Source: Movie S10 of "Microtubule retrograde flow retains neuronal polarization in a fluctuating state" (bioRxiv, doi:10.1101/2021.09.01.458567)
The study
The authors culture hippocampal neurons from embryonic mice (E16.5-E17.5) and film microtubules in the neurites (the projections from the cell body, or soma) around the time an axon forms, using photoconversion, live imaging and drugs.

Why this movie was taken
It belongs to the drug experiments, with data from Fig. 4E and F. Three panels show separate neurons after one day in culture: left, control (DMSO); middle, 40 µM para-amino blebbistatin (Pa-Blebb, a myosin II inhibitor); right, 6 nM taxol (a microtubule-binding drug). Treatment was for 120 min before imaging. All neurons express the tubulin TUBB2a fused to mNeonGreen. Colour codes tubulin intensity, blue lower and yellow higher (colour bar marked 0.1 to 0.9; units not stated). Spinning disk microscopy, one image every 3 min; the printed clock runs from 00:00 to 04:00 h. Scale bar probably 20 µm (figure legend value for overview images). Some frames may be repeated.

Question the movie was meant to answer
How does tubulin intensity in the individual neurites behave over several hours, and does this differ between control, Pa-Blebb and taxol?

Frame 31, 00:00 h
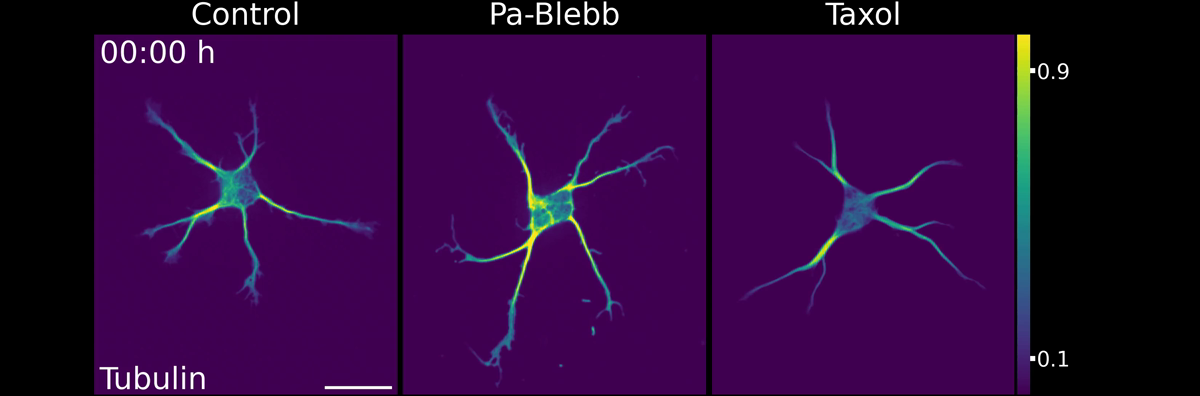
These are three young hippocampal neurons, each still with several neurites, and none has one that clearly dominates as an axon. Each neurite is built around a microtubule bundle that gives it support and carries motor-driven transport, and it ends in an actin-rich growth cone. In cultured neurons generally, one neurite later outgrows the rest and becomes the axon. TUBB2a-mNeonGreen labels free tubulin as well as polymer, so a brighter shaft probably means more microtubules, though shaft thickness also contributes.

The movie asks whether each neurite keeps its share of microtubules or gains and loses it over hours. Pa-Blebb tests whether myosin II contractility matters; low-dose taxol tests the effect of altering microtubule dynamics and stability.

Both drugs have already acted for two hours, so this is not an untreated baseline. In the control, tubulin is densest in the proximal shafts and thins toward spread growth cones, neurites differ in content, and a looser microtubule meshwork fills the soma. The Pa-Blebb neuron has branched, ragged tips, consistent with relaxed actomyosin. The taxol neuron's neurites taper to slender ends without broad growth cones, and its soma is dim relative to its best-filled neurite. With one cell per condition, these differences could be individual variation.

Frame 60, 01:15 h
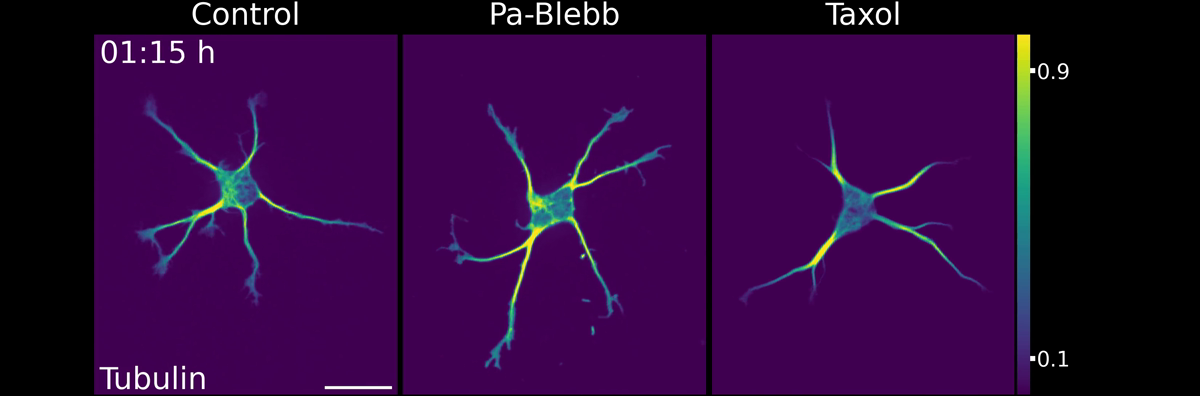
The control neuron is redistributing tubulin between neurites rather than steadily filling one. The long neurite on the right gains roughly a third near the soma until 00:45–00:54, then falls back to its starting level by 01:15, while its growth cone narrows. The upper-left neurite follows a similar rise and fall. The upper-right neurite instead fills and spreads a growth cone as its side branch thins. The shared stem of the paired lower-left neurites gains slightly and stays rich; a small process beside it, present from the first minutes, repeatedly fans out.

Under Pa-Blebb, tubulin still fluctuates: the lower-right neurite peaks at about 00:18–00:30 and then fades, and the upper-left one dims, while the long lower neurite fills far along its shaft. Some redistribution therefore persists under the inhibitor, although the movie cannot show how completely myosin II is blocked. The taxol neuron mostly gains: its lower-left neurite stays richest while the upper and right-hand shafts brighten gradually, consistent with more persistent microtubules. Only its slender upper-left branch thins, almost to nothing.

Transport of microtubules or local polymerisation and loss could produce these changes; total tubulin signal cannot separate them.

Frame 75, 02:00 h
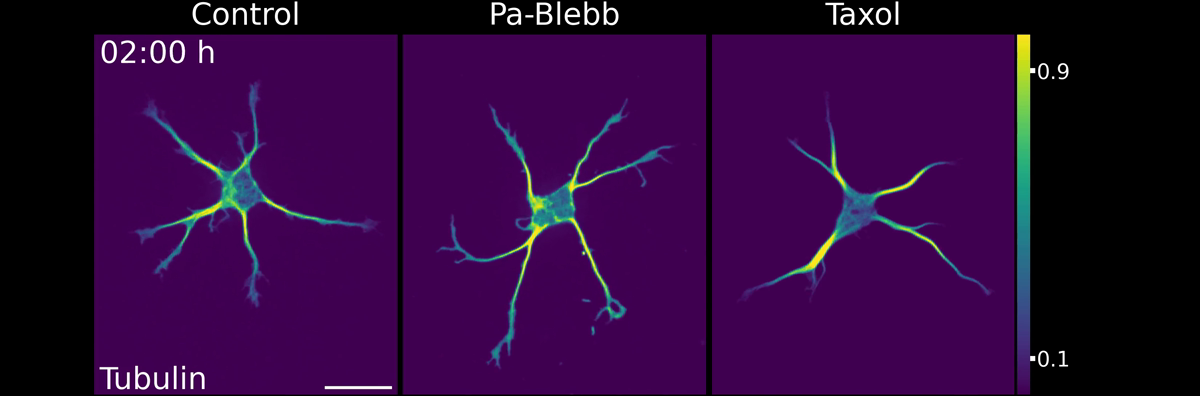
The control neuron keeps moving its tubulin-rich state between neurites, and no neurite holds it. The right-hand neurite refills by about 01:24–01:36, then partly dims, although its growth cone is spread again at 02:00. The upper-right neurite peaks near 01:39 and fades, so its earlier filling was also temporary. The downward neurite fills abruptly at 01:54. At the same time the lower branch of the lower-left pair swells at the fork; the swelling moves toward the tip by 02:00 at roughly 2–3 µm/min, taking the scale bar as 20 µm, and this tubulin-poor shaft brightens. An outward-moving swelling at this speed resembles the actin waves of other hippocampal cultures (PMC4805541), although actin is unlabelled. The staggered swings fit neurites sharing a limited microtubule supply, but independent fluctuations could look similar.

Under Pa-Blebb, the lower-right neurite refills strongly after its earlier fade while the long lower one dims, so redistribution continues under the inhibitor. The refilled neurite's tip curls into a loop, perhaps because its microtubules bend within a growth cone with weakened contractility.

The taxol neuron largely keeps its ranking: the lower-left shaft stays richest, although the faint upper-left branch returns within about ten minutes of 01:18. Stabilised microtubules probably turn over or relocate less.

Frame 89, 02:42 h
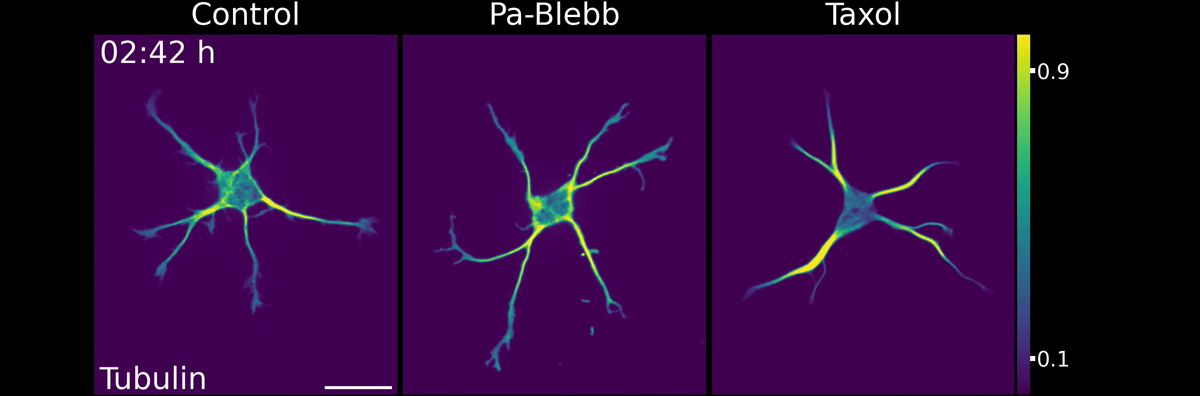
The control neuron is again shifting its tubulin-rich state between neurites. The upper-right neurite refills, peaks around 02:18 with a spread growth cone, then loses about 40% of its shaft tubulin between 02:27 and 02:33 as its tip thins. Its side branch briefly spreads a growth cone at 02:36, an apparent exchange between two processes with a common base. The upper-left neurite fades to about 02:27 and partly recovers; the downward one fades by 02:09. The right-hand neurite fills from about 02:09, dips near 02:21 and refills, with a spread growth cone at 02:42. The thin lower branch of the lower-left pair swells at 02:21, and its shaft doubles its tubulin.

In other young hippocampal neurons the microtubule network flows collectively at about 0.04–0.3 µm/min (PMC9635826). That is too slow alone for the upper-right loss, so depolymerisation or faster export toward the soma probably contributes.

Under Pa-Blebb, tubulin in the lower-right neurite shifts toward the soma: the looped tip fades after about 02:15 while the proximal shaft still gains. The tip repeatedly uncoils, recurls and finally thins, so the loop was a transient state.

The taxol neuron keeps its lower-left shaft richest while the upper-left branch continues to gain. No main shaft shows a control-like emptying.

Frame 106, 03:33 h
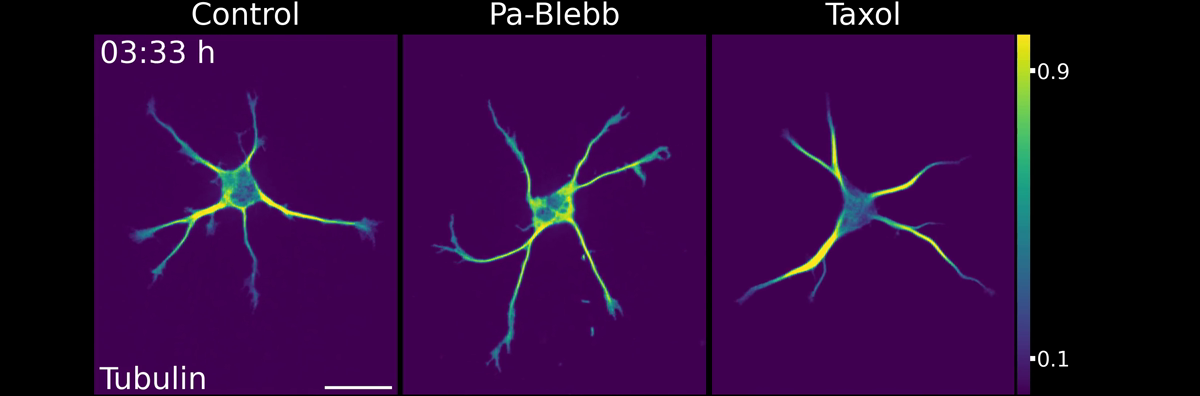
The control neuron again trades its tubulin-rich state between neurites. After 02:42 the right-hand neurite empties and its growth cone collapses to a thin tip, while the upper-right neurite and the paired lower-left stem fill sharply by 03:00. The upper-right then weakens, briefly recovers at 03:24 and fades, as the right-hand neurite refills to about twice its 03:03 level. The lower-left stem stays rich meanwhile, so any competition for tubulin is not winner-take-all. In the refilling right-hand neurite, the shaft brightens by 03:09 before the growth cone first opens at 03:18; most of the filling follows, with the cone widely spread by 03:33. Microtubules or their cargo may thus help open a growth cone, which then favours further filling, but this order does not prove it.

Under Pa-Blebb, changes are milder. The lower-right shaft fades after about 02:54 while the right side of the soma gains tubulin, especially from 03:15. The lower-right tip loops again, then opens into a compact, tubulin-richer end by 03:33, while another tip curls on the right; tip bending thus recurs under the inhibitor.

The taxol neuron keeps its ranking, and the upper-left branch's gain has levelled off. Such persistence fits microtubules that exchange less between neurites.

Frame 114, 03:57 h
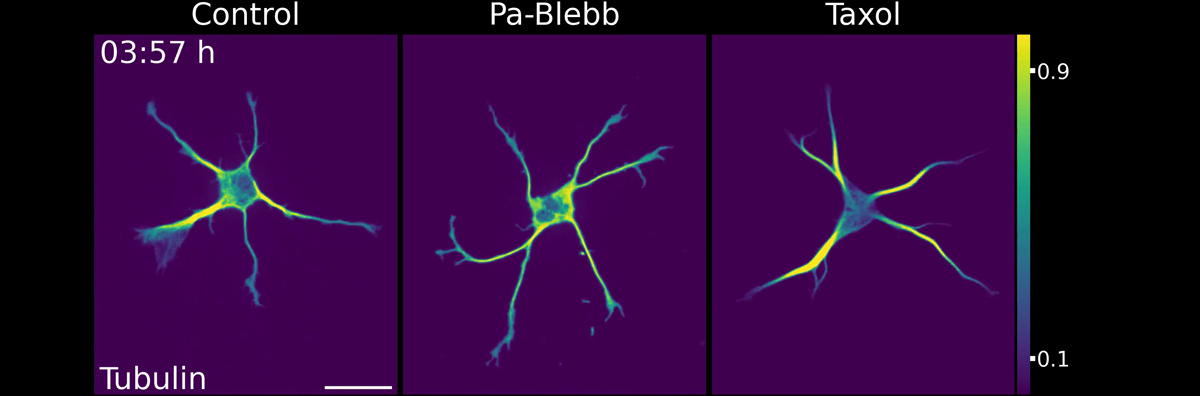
The control neuron redistributes its tubulin once more, ending with no stably dominant neurite. After 03:33 the right-hand neurite's growth cone collapses by 03:42 and its distal shaft dims, while the upper-left, downward and upper-right neurites gain tubulin to differing degrees until about 03:48, then weaken. The paired lower-left stem dips slightly and begins to refill by 03:51. The lower branch of that pair widens into a broad fan containing faint, splayed tubulin, and the partner branch doubles its tubulin between 03:48 and 03:57. Probably an actin-driven spreading wave widened this neurite and let microtubules invade, but actin is unlabelled.

Under Pa-Blebb, the right-hand loop opens by 03:42 and the left tip compacts, then re-extends, with little change in shaft tubulin.

The taxol neuron keeps its ranking even as the upper-left branch hooks and the upper tip bends and straightens. Its tips therefore remain motile while shaft tubulin stays put, suggesting that taxol limits microtubule redistribution rather than all neurite movement.

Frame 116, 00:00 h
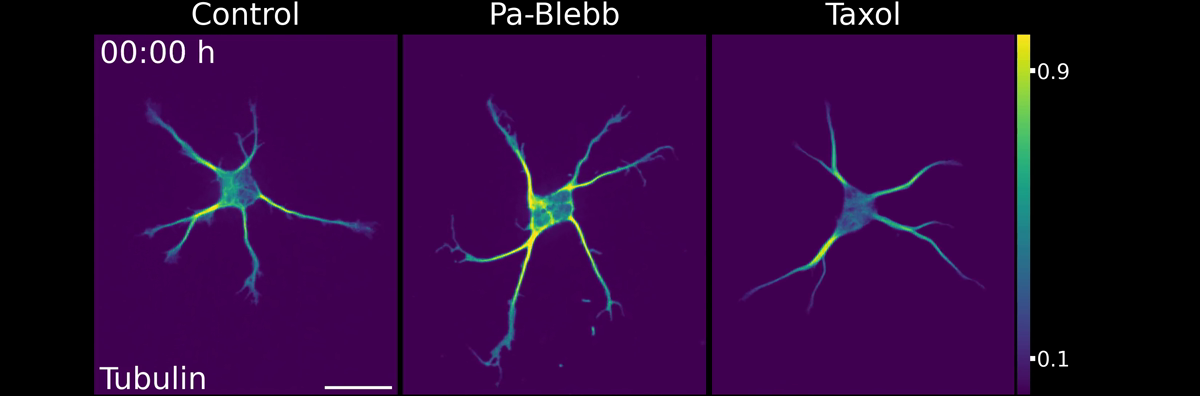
The control neuron's last real step, to 04:00, resolves the broad lower-left fan into two separate branches within three minutes, so the fan was transient. The side branch near the upper-right neurite briefly spreads a growth cone. The recording then restarts, so the change to 00:00 is not a reversal by the cells, but it allows start and end to be compared.

Over four hours the control neuron keeps the same main neurites; its lower-left stem ends richer, though this state has come and gone before. The Pa-Blebb neuron has shifted tubulin out of its upper-left and long lower neurites, and the soma's richest side has moved toward the right, so redistribution persists under myosin II inhibition. The taxol neuron's main shafts all end richer, with the lower-left still leading and the soma no brighter than before. This fits polymer accumulating in the neurites. Rising reporter expression could contribute, because displayed whole-cell signal grows by roughly 40% in the control and 70% with taxol, though hardly under Pa-Blebb; an unchanged soma makes expression alone less likely.

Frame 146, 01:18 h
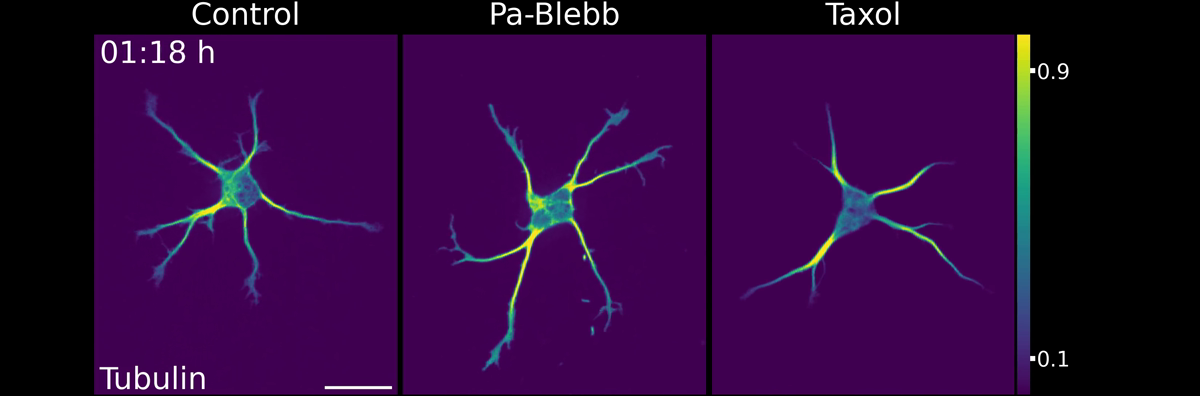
These are the same cells replayed, since the recording restarted at 00:00, so this interval adds detail but no independent evidence that the cycling repeats.

In the control, the right-hand neurite's growth cone narrows by 00:33, respreads at 00:48 as its shaft fills, then thins by 01:03 as shaft tubulin declines, so tip and shaft can change together within about 15 minutes. The lower branch of the lower-left pair has a broad growth cone from 00:45, before its shaft is brightest at about 01:06. This weakens the idea that microtubule filling must come first; actin-driven spreading may sometimes lead.

Under Pa-Blebb, the lower-right growth cone briefly fans out at 00:18 and thins by 00:33, while the shaft peaks slightly later and fades. Spreading and retraction therefore persist despite the inhibitor.

With taxol, most shafts gain gradually, but the upper-left branch is fainter by 01:18, so redistribution looks reduced rather than abolished.

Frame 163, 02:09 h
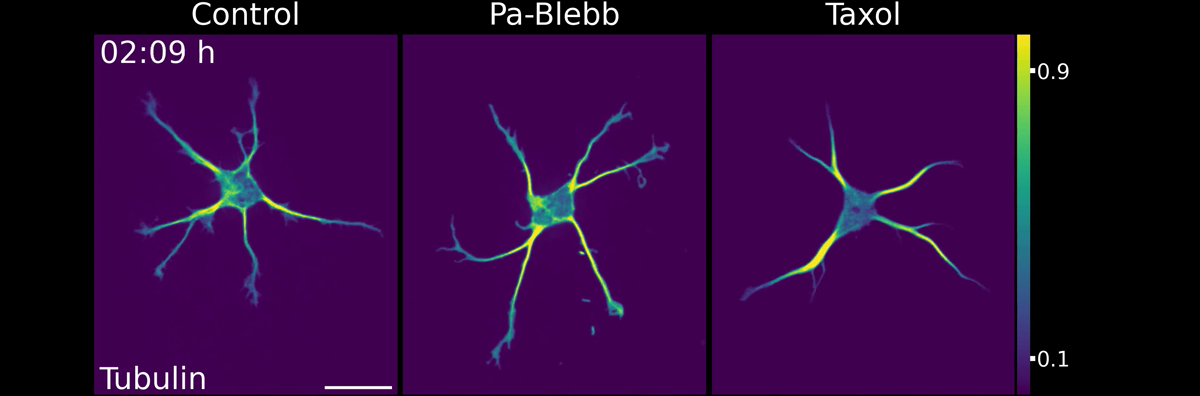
The control neuron passes its tubulin-rich state around in short pulses; because this is the replay, these are finer details of the same swings. The right-hand shaft fills far outward by 01:27 as a swelling travels along it, from mid-shaft at 01:24 to the tip, where a growth cone spreads at 01:30. The shaft declines by 02:00 and refills near the soma by 02:09. The downward shaft brightens sharply at 01:54, stays rich for about ten minutes and has faded by 02:09. In the upper-right neurite a compact growth cone is present before the shaft peaks at 01:39, then the tip widens and advances as the shaft empties. Microtubules or their cargo may thus boost a growth cone that actin has already opened. The small process beside the lower-left stem spreads and shrinks repeatedly yet stays tubulin-poor, so spreading alone does not secure a microtubule bundle.

Under Pa-Blebb, the lower-right shaft refills progressively from about 01:24 to 02:09 while its tip loops, compacts by 01:42, opens and recurls; meanwhile the long lower shaft dims.

With taxol, the upper-left branch recovers within about ten minutes, while the small branch below the lower-left shaft thins. Minor branches thus remain dynamic although the main shafts keep their ranking.

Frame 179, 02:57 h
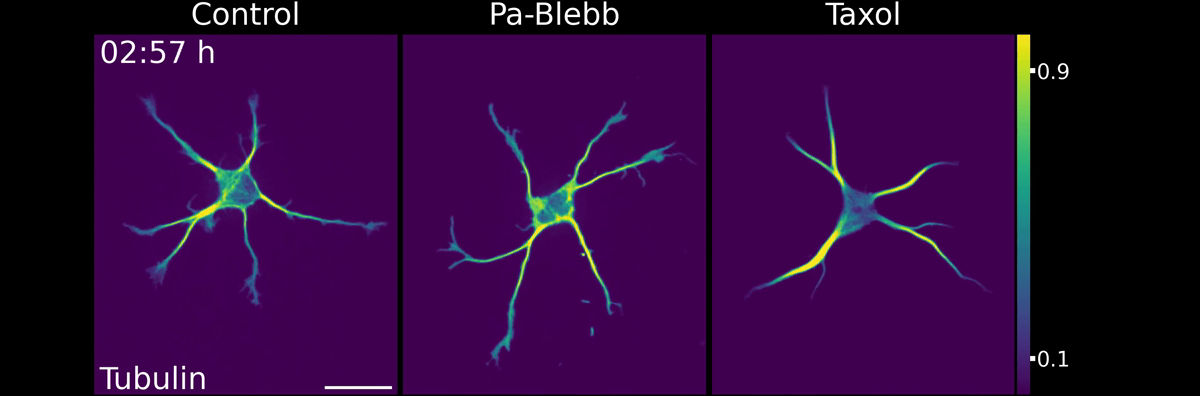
The control neuron again moves its tubulin-rich state between neurites; this is still the replay, so it sharpens the order of events rather than repeating the experiment. The upper-right shaft fills by 02:18–02:24 and falls back by 02:33. Its side branch is thin while that shaft is full, respreads at 02:33 and is thin again as the shaft refills at 02:57, so the two processes probably share supply at their common base. The lower branch of the lower-left pair is thin and tubulin-poor at 02:18. By 02:21 a swelling lies partway along it, by 02:24 the swelling has moved toward the tip, and the shaft behind it doubles its tubulin. This is the clearest case here of widening that travels outward with filling in its wake, as described for actin waves (PMC4805541). The branch is enriched again by 02:51–02:57. In the right-hand neurite the growth cone narrows by 02:48 as the shaft begins to lose tubulin, and both decline further by 02:54.

Under Pa-Blebb, the lower-right tip uncurls and thins as its distal shaft gradually fades, while the proximal shaft stays rich.

With taxol, the upper neurite lengthens and brightens without any shaft emptying, so growth continues although redistribution looks limited.

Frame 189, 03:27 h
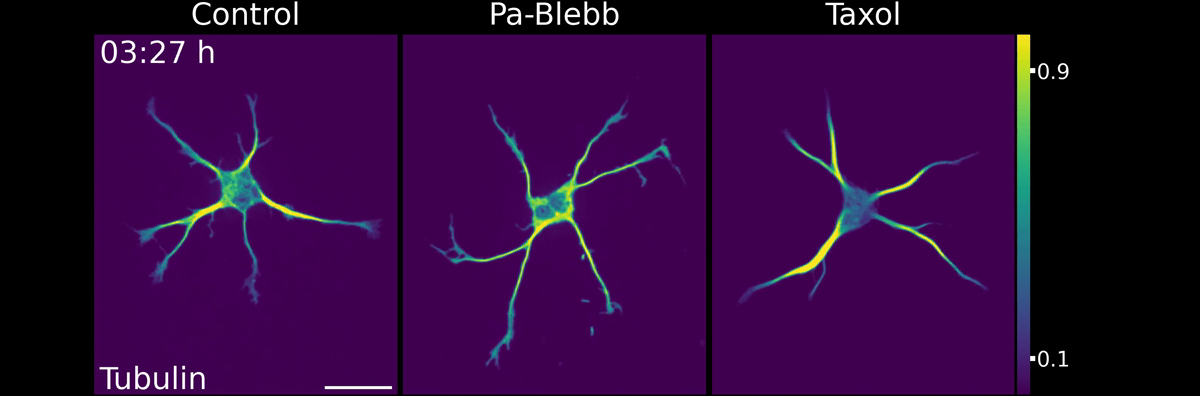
The control neuron fills its right-hand neurite as the upper-right one empties; this is still the replay. The upper-right shaft peaks around 03:00–03:03 with a spread growth cone and fades by 03:12. Its side branch, almost gone at 03:06, respreads as the main shaft dims, again suggesting shared supply at their base. The right-hand neurite stays thin-tipped while its proximal shaft fills by 03:12. Its growth cone opens at 03:18, narrows, and reopens by 03:27 as tubulin reaches farther outward. Early filling precedes the first spreading, but the strongest filling follows it, so each may reinforce the other. The lower-left stem stays rich while enrichment shifts modestly from its lower branch to its partner, perhaps a redirection at the fork.

Under Pa-Blebb, the lower-right shaft fades gradually while its tip repeatedly loops and opens.

With taxol, the upper right-hand neurite extends its slender tip, but shaft ranking holds, so tip growth does not require large redistribution.

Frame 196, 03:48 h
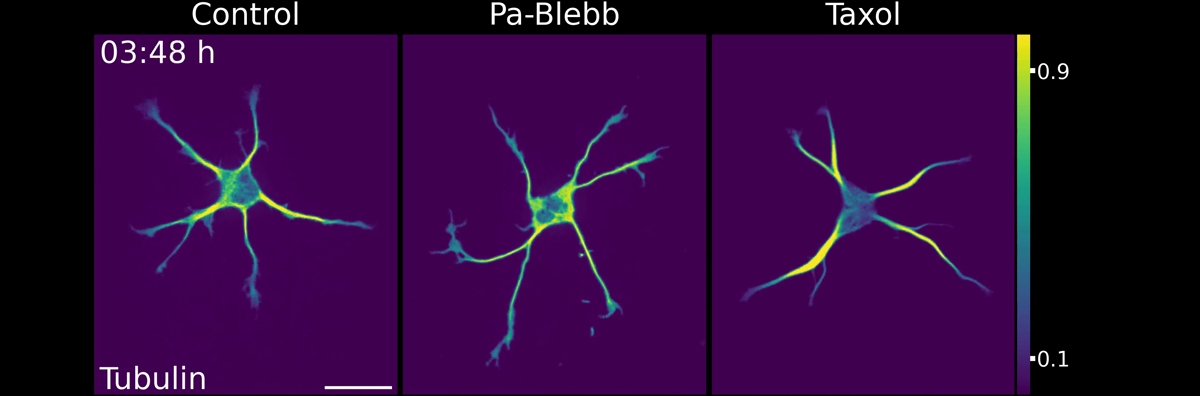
The control neuron spreads its tubulin-rich state from two neurites to several; this is still the replay. The right-hand shaft stays full far outward until about 03:39, but its growth cone, spread at 03:33, compacts to a knob by 03:39 and a thin tip by 03:42, when the distal shaft dims too. Tip compaction thus begins before the loss, while the proximal shaft stays rich, so a full shaft does not keep a growth cone open. The lower-left stem then weakens and its branches' growth cones shrink, as the upper-left and downward shafts brighten. In the upper-left neurite a swelling lies mid-shaft at 03:39, farther out at 03:42, and reaches the tip as a spread growth cone by 03:45 while the shaft fills, another outward-moving event resembling an actin wave. The upper-right neurite reopens its growth cone by 03:39 while its shaft is modest, and refills by 03:48, another case where actin probably leads. Opposite changes fit a shared supply, without proving direct exchange.

Under Pa-Blebb, the left tip condenses into a star-shaped end and the lower-right tip compacts, then spreads, with little shaft change.

With taxol, the upper tip shortens or bends between 03:45 and 03:48 as its neighbour hooks, yet neither shaft empties.

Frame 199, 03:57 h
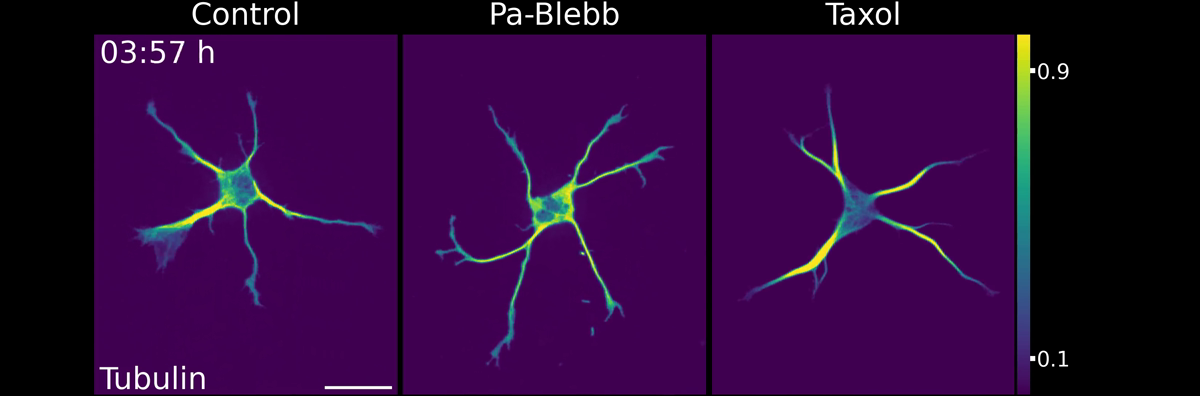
The control neuron gathers tubulin into its paired lower-left neurites while others lose theirs; this is still the replay. The stem is already refilling slightly at 03:51, as the lower branch widens near the fork. The widening then moves outward at roughly 2 µm/min and opens into the broad fan by 03:57, while the partner branch doubles its tubulin. In other hippocampal work, actin waves travel at 2–3 µm/min, widen neurites and admit polymerising microtubules (PMC4805541), so an actin wave is a good candidate. However, the stem fills no later than the widening, so I cannot say the wave comes first. The downward shaft, rich at 03:51, dims by 03:54, and the upper-right shaft and its side branch weaken together, so here they do not exchange.

Under Pa-Blebb, the left star-shaped tip opens into slender arms without shaft enrichment. With taxol, the upper tip re-extends while the shafts keep their ranking. Tip remodelling alone therefore need not redistribute tubulin.

